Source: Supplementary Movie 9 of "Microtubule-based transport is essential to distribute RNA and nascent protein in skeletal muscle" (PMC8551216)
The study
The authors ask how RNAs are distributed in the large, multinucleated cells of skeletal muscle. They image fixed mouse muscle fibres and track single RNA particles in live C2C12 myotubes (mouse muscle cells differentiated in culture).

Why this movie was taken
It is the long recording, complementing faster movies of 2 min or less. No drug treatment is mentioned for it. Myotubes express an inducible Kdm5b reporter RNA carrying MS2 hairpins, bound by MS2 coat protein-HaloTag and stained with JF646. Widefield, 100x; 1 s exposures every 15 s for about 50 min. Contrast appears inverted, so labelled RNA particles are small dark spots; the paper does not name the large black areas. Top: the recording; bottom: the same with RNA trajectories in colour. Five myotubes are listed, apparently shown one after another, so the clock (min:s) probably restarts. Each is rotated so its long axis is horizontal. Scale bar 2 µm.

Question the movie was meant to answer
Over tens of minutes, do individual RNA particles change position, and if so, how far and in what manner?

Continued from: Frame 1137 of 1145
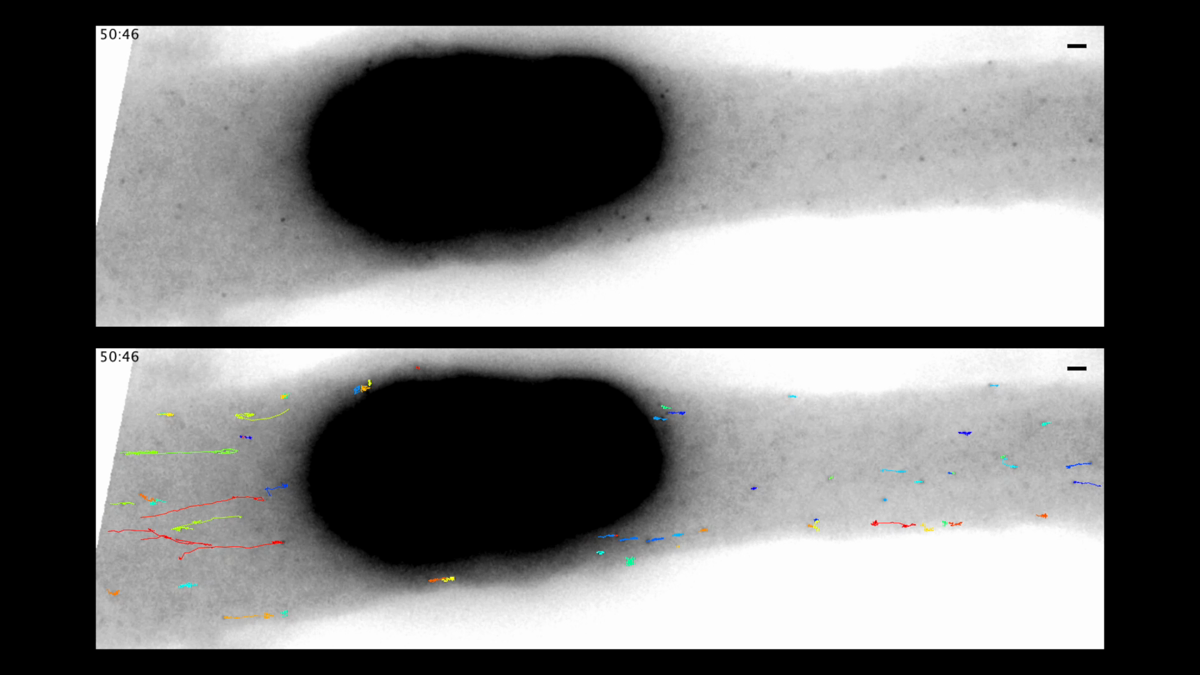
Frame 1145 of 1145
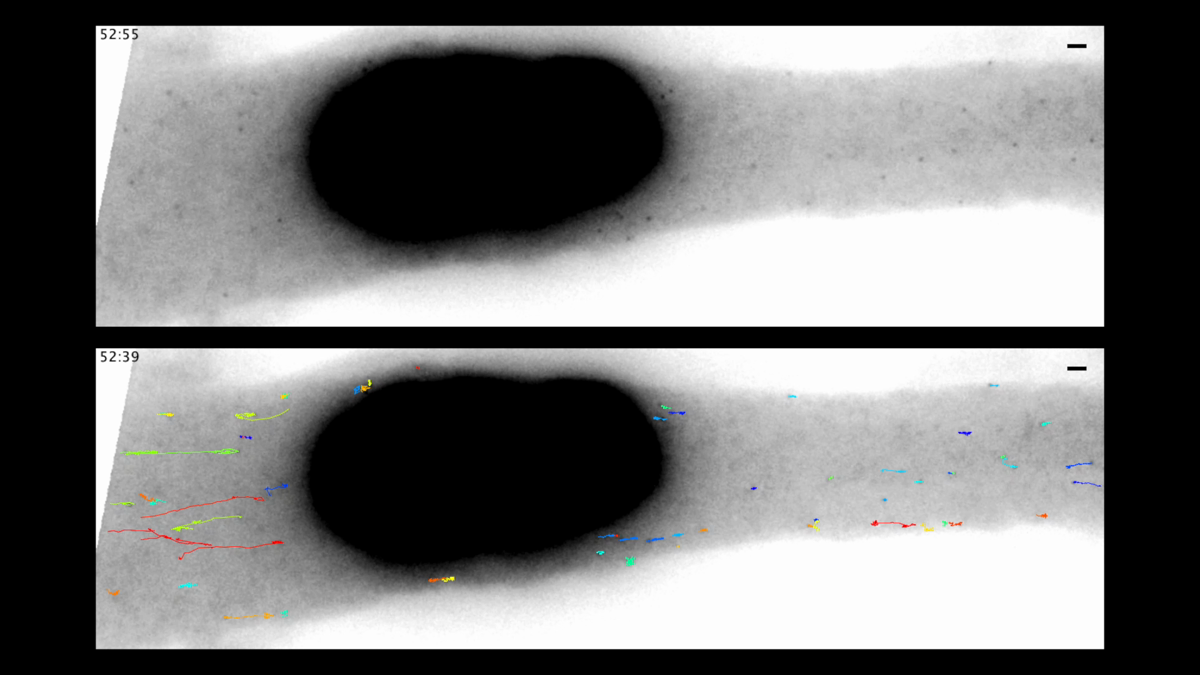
Almost all reporter RNAs in this myotube stay put over the last 2 min, leaving the contrast between a quiet majority and a few lengthwise travellers intact. The one clear mover is the looping RNA left of the presumed nuclear cluster. Its spot shifts about 1.4 µm toward the cluster by 52:55, within the 2-3 µm stretch it had already retraced. This back-and-forth looks like local wandering or alternating short motor runs rather than renewed long-range transport. The RNA that arrested early beside the cluster still has a spot near its stopping point, and those by the tapering end hold theirs.

Over tens of minutes, then, individual RNAs do change position, but unevenly: most remain within 1-2 µm, while some cover roughly 5-13 µm along the cell, in either direction, in steps separated by long pauses. That pattern would spread RNA away from nuclei slowly. Intermittent microtubule transport explains it best, with channelled diffusion and anchoring still possible; separating them would need faster imaging or microtubule disruption.

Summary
A myotube's nuclei export mRNA-protein particles into one long, shared cytoplasm. Here MS2 coat protein marks single Kdm5b reporter RNAs. The frames followed myotubes 3 and 4, and particles were already dispersed at the start of both recordings.

In myotube 3, most RNAs stayed within 1-2 µm for 53 min. One central RNA rested for about 8 min, then covered about 10 µm by 16:39 and 13-14 µm by about 22 min. Another rested for some 20 min, then moved about 7 µm by 29:40. Two more confined RNAs became mobile at about 39 and 44 min.

In myotube 4, two RNAs moved about 5 µm away from the presumed nuclear cluster within 3 min, and a third moved 10 µm toward it between 05:54 and 11:33. A fourth entered the view and moved about 12 µm by 26 min, passing an RNA that stayed at rest. Margin particles left near-rest at about 21 and 35 min. By 52:55 most RNAs were still local.

Probably, RNAs alternate between confinement and brief motor runs on lengthwise microtubules, which would spread them slowly. Neither microtubules nor motors were labelled.

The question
Yes, individual RNAs change position over tens of minutes, but unevenly. Most shift only 1-2 µm, while a minority cover roughly 5-14 µm, mainly along the cell, in both directions, with long pauses. Frames 729-849 show this in myotube 3, and frames 1017-1145 show it again in myotube 4.

The movie answers clearly whether and how far RNAs move, but only partly how. The 15 s sampling cannot separate short motor runs from channelled diffusion, 1 s exposures blur fast particles, and tracks may be broken or wrongly joined; in myotube 4 one drawn path joins a resting RNA to a passing one. Opposite movements, and travellers passing resting RNAs, argue against bulk flow. Only two of the five listed myotubes were examined here.

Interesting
1. RNAs switch between confinement and travel (myotube 3 at about 8, 20, 39 and 44 min; myotube 4 at about 21 and 35 min). Confinement may be a reversible state, such as temporary anchoring or caging. Moderately sure: these spots can be followed through the switch, but sampling is sparse. Test with faster two-colour imaging of RNA and microtubules, with and without nocodazole.

2. In myotube 4, nearly all paths of about 5 µm or more lie left of the presumed nuclear cluster; right of it, the longest reach about 4 µm (frames 1077 and 1145). Local microtubule organization or crowding could set mobility regionally. Low to moderate confidence, with few particles and one cell. Test by mapping microtubules and inert tracer diffusion on both sides of nuclei in many cells.

3. Several RNAs beside the cluster's tapering end form a row and remain there past 50 min, shuffling lengthwise by only about 1-2 µm. They could share a filament or a perinuclear anchor. Low confidence: the alignment could be chance, although the shuffling argues against stuck label. Test by labelling nuclei, microtubules and desmin, and by releasing ribosomes with puromycin to check translation-dependent anchoring.

